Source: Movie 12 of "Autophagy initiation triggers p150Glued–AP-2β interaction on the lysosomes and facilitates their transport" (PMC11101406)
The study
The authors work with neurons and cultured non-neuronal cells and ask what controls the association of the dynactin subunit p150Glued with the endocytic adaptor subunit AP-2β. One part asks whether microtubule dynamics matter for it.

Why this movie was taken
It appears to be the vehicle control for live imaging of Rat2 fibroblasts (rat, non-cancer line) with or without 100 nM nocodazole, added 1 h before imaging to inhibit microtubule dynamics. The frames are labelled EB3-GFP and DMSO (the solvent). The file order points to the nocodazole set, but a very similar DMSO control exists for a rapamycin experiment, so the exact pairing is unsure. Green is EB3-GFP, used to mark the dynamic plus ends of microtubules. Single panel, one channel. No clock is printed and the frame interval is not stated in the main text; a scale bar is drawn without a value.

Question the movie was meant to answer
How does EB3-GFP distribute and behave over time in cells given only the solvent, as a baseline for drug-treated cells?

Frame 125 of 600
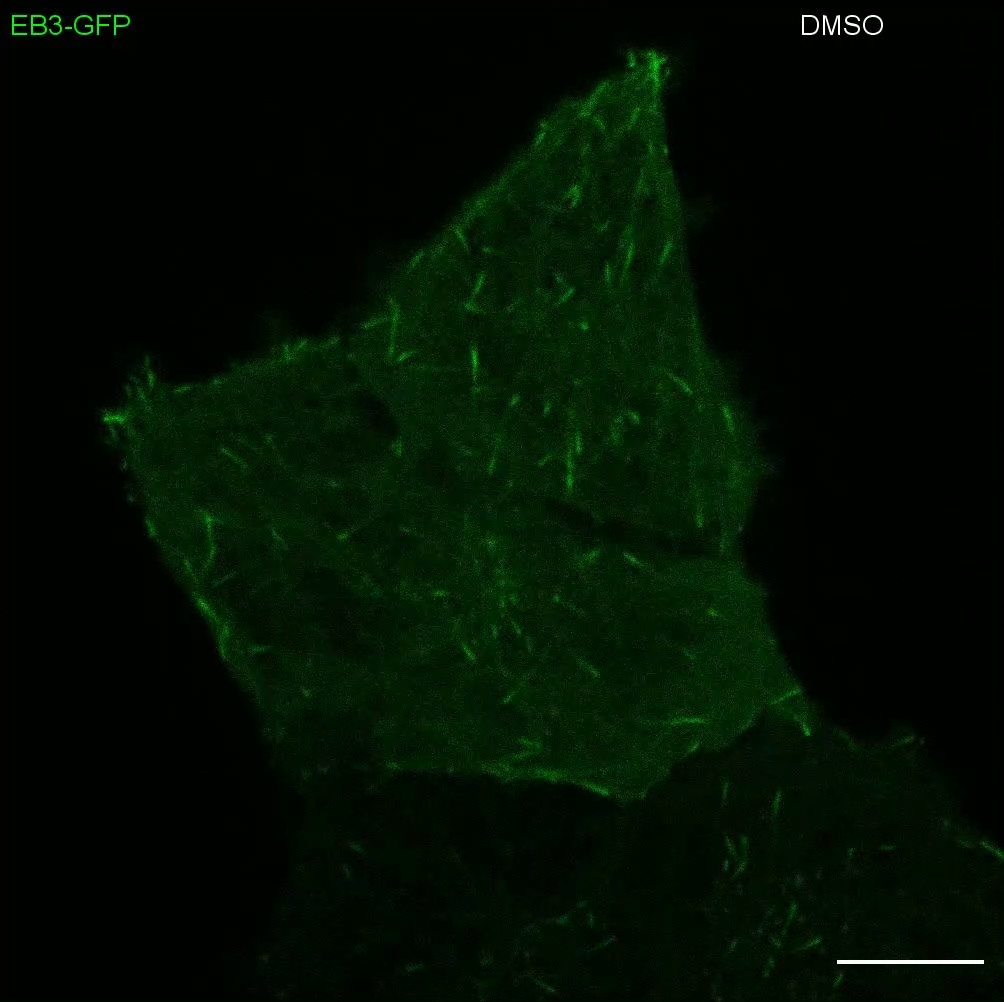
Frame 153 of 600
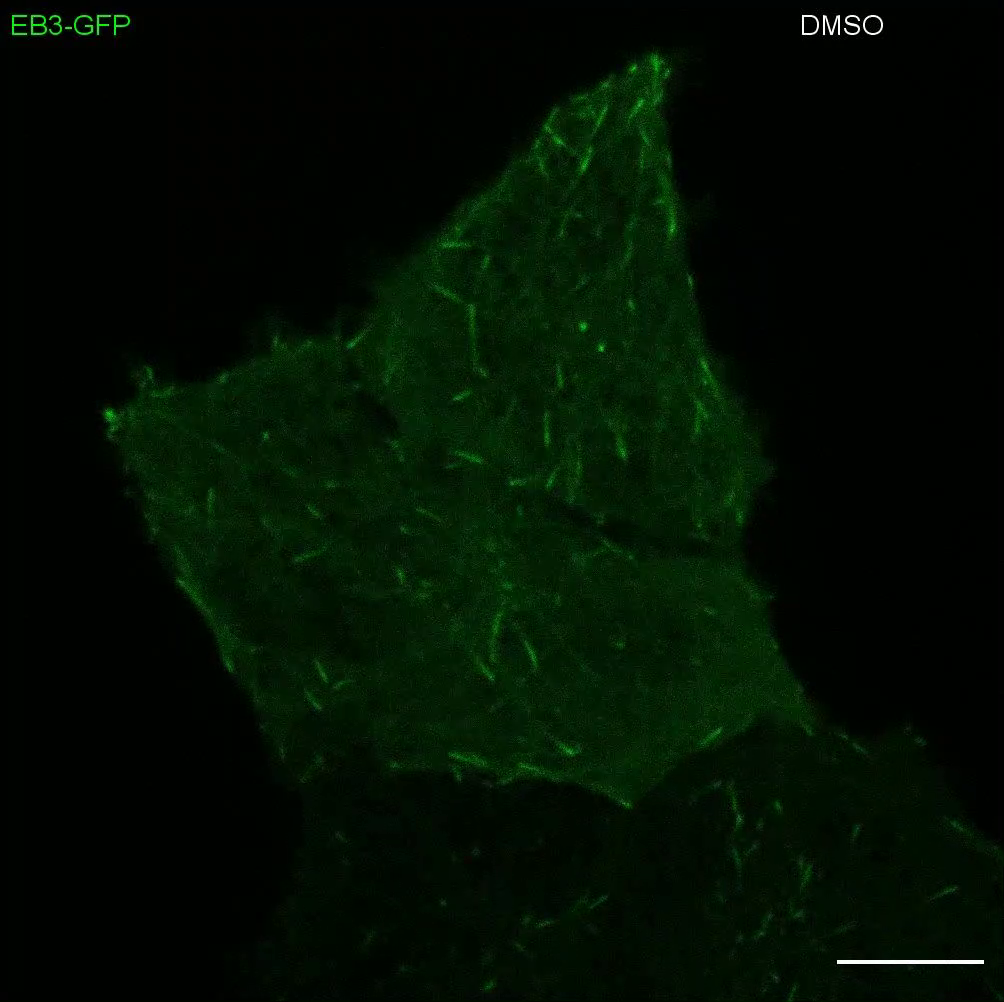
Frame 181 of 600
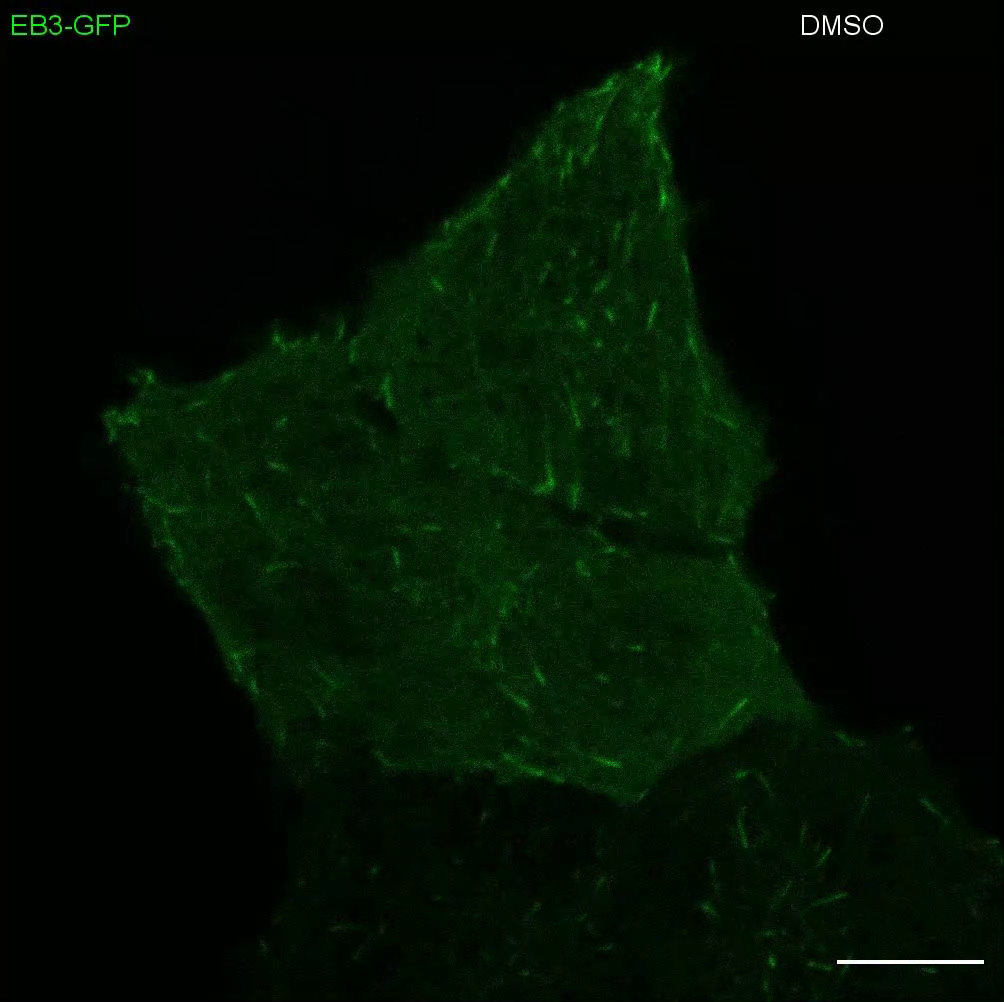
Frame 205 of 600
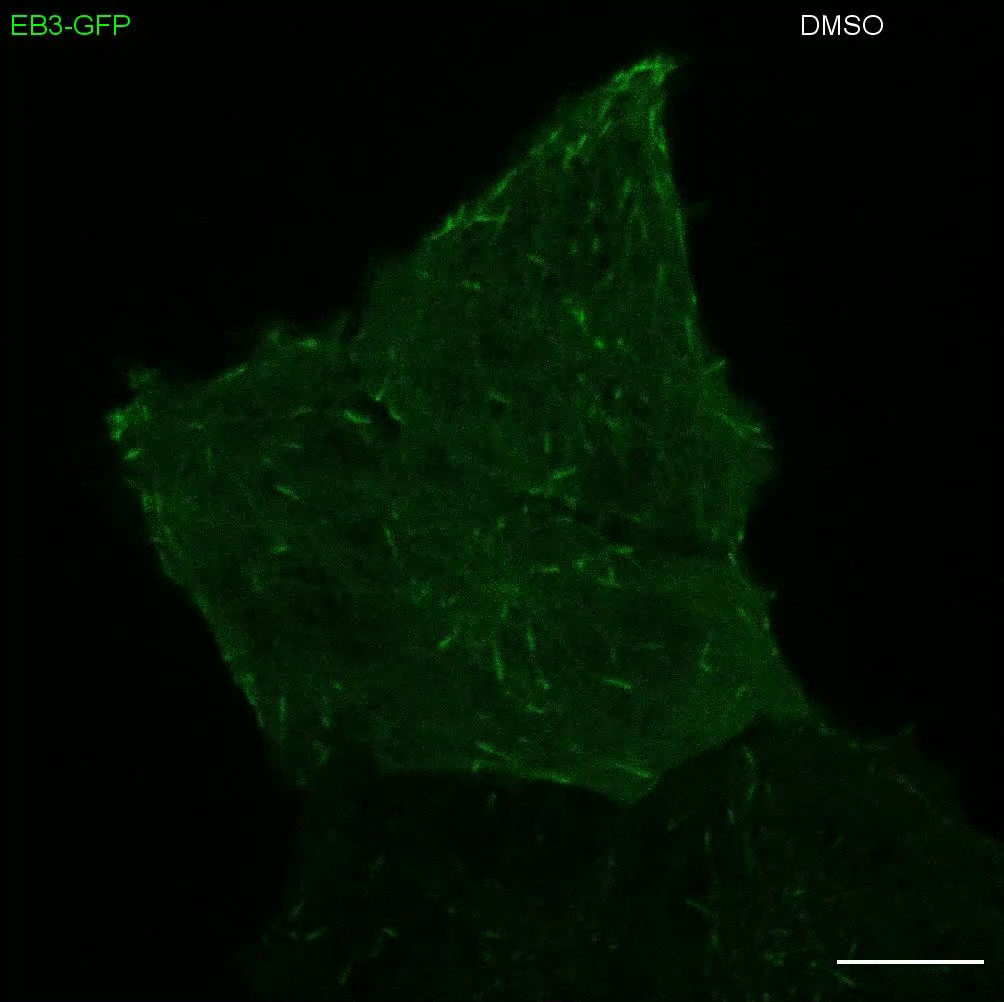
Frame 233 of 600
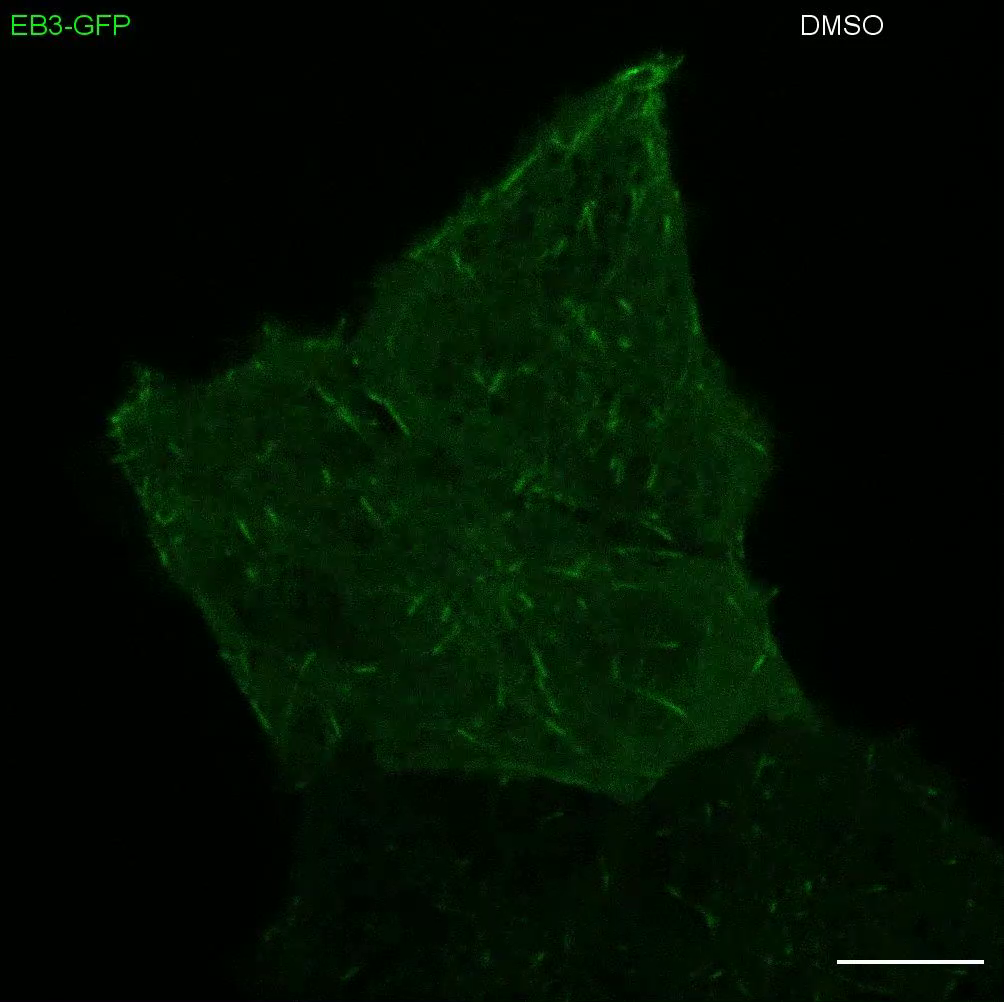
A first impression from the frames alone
Paired long-lived EB3 spots mark a possible second microtubule-organising focus in the protrusion. One round EB3 spot is visible by frames 120-137. A second sits beside it by frames 153-154, about a fifth of the scale bar away. Both are near the same place at frames 188-206, while ordinary comets move on or fade over much shorter intervals. Short comets surround the site at frames 181-233, a loose ring of comets lies close by at 257-259, and an arch and then a Y-shaped group form there at 393-411. Notes 6-8 favoured ends growing through the focal plane, but single vertical ends should not hold one place for so long. The site could be a centriole pair, a Golgi-type nucleation site, or a place where ends repeatedly arrive. A source here could explain the inward comets at the protrusion's base: they would be growing away from a local focus, with no need for looped microtubules. No marker identifies the spots, and sampled frames cannot prove they are the same objects throughout.

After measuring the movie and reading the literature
Second microtubule centre beside two passing bright spots
In one movie, growing microtubule ends spread outward from a second centre in the pointed part of the bright patch, most simply the ordinary centrosome of a neighbouring or two-nucleus cell, and two bright spots close to that centre stay put for about 20 to 30 seconds but cannot be identified without a marker.

No marker for DNA, centrosome or Golgi was imaged, so identities below are inferred. What is seen is one second comet source in one movie, with bright spots near it.

Spots. Two round EB3 spots do sit in the protrusion. The first lasts from about frame 110 to 215 and the second from about 140 to 215, roughly 31 and 22 s at 0.3 s per frame. They dim together near frame 170 and recover, with a slight loss of sharpness in the field, as lasting objects leaving focus would. I first read them as separate brief bouts; that was wrong. Yet they start 30 frames apart, a third spot joins near frame 200, the first drifts, the second seems to leave as a comet, and all are gone by about 290. The claimed span to frame 428 fails: the later arch and Y are ordinary comets. Static signals are enriched near both comet sources but also occur elsewhere, including three bright spots that are not sources. A centriole pair, ends growing through the focal plane, and EB3 aggregates all remain open.

Source. Of 97 tracks around the site, 63 head outward and 4 inward, in all directions. The mean outward cosine is 0.61, against at most 0.23 in 2,000 shuffles and 0.70 at the obvious central aster. The origin fits at (593,344), give or take 12 px, and is already there before the spots appear. The 63 inward comets at the protrusion's base point away from it, so looped microtubules are unnecessary.

Meaning. The source is probably the centrosome of a second cell. The upper part has its own nucleus-like oval, and clefts cut in from both flanks. At the right cleft only 4 of 38 approaching comets cross, fewer than at three of four neighbouring lines tested. But no barrier was found in the middle (3 of 18 crossed) or on the left (4 of 9), and brightness is similar on both sides. A binucleate or partly divided cell therefore remains a strong rival, and a Golgi source a weaker one. Across other movies, sources appear in 3 of 5, never two separate ones in one cell; the two nocodazole movies have too few moving comets to test.

Paper and literature. Supplementary Fig. S6D shows this field but plots only track number and displacement; S5 and S7 show other cells. Locating centres from EB3 comets is established, with markers, in PMC9782006. A real observation, but an ordinary one.

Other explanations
1) Binucleate or incompletely divided cell, about 27%: fits no barrier in the middle and similar brightness; the right-cleft barrier does not exclude it.
2) Golgi or other non-centrosomal source within one cell, about 10%: would also give outward comets. Similar tightness to the central focus is weak evidence against, since that focus is itself unmarked. Not excluded.
3) Spots are a centriole pair: FOR, 9 and 19 px from the fitted origin, within error, lasting 22-31 s and dimming together with a slight loss of sharpness. AGAINST, spot 2 is absent while spot 1 is bright (110-140), a third spot appears, both vanish by ~290 while the source remains, spot 1 drifts, and spot 2 seems to lengthen and leave as a comet.
4) Ends growing through the focal plane: FOR, the same staggered starts and the comet-like departure; static dwellers are more frequent near both sources: upper 7 of 43 tracks against 28 of 429 in the surrounding upper area (p=0.03), lower 8 of 40 against 159 of 2,300 elsewhere (p=0.006). AGAINST, joint dimming and recovery in one place.
5) Aggregates or satellites: EB3 at satellites is reported; static non-source spots exist.
6) Artefact: low; frame noise is nearly uncorrelated (0.083) and directions far exceed shuffles. Focus change is real and limits the spots' time course.
7) Looped microtubules: not needed for the base comets.

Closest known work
PMC9782006 (opened in passages): EB3-GFP comets used to locate and count nucleation at centrosome and Golgi; the centrosome is 'clearly seen as a bright dot', checked by p150Glued and mannosidase II staining. Same reading as here; differs by having markers. This is the nearest. PMC4074188 (opened in passages): EB1-GFP tracks radial from a single perinuclear locus, most likely the centrosome; here two loci in one bright territory. PMC4518901 (opened, abstract only): EB3 at centriolar satellites. PMC7290758 (opened in passages): in G2 cells mean centrosome separation 2.48 um and in prophase 5.14 um, so the ~17 um between the two foci here (about 250 px between fitted origins) is larger than those means, an argument against one mononucleate cell with split centrosomes; different cell line. PMC8606533 and PMC4639703 were search results only. Left as new: only this unmarked example.

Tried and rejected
Withdrawn: my first claim that the spots switch on and off separately in brief bouts; local-peak following shows continuity with a joint dip. The fixed 4-px aperture in a check missed spot 1's drift. Joined tracker paths 81-297 and 141-252 overstate duration, as they bridge to other comets. Duplicate frames: none seen. Temporal smoothing: not supported. Separate-cell test by crossings: right cleft partly supports, middle and left do not. Brightness across the cleft: inconclusive. Divergence map: finds the known central focus, but split MOESM9's single visible aster into two peaks 90 px apart, so peak count alone does not prove two sources; in the main movie the foci are about 250 px apart with separate outward patterns.

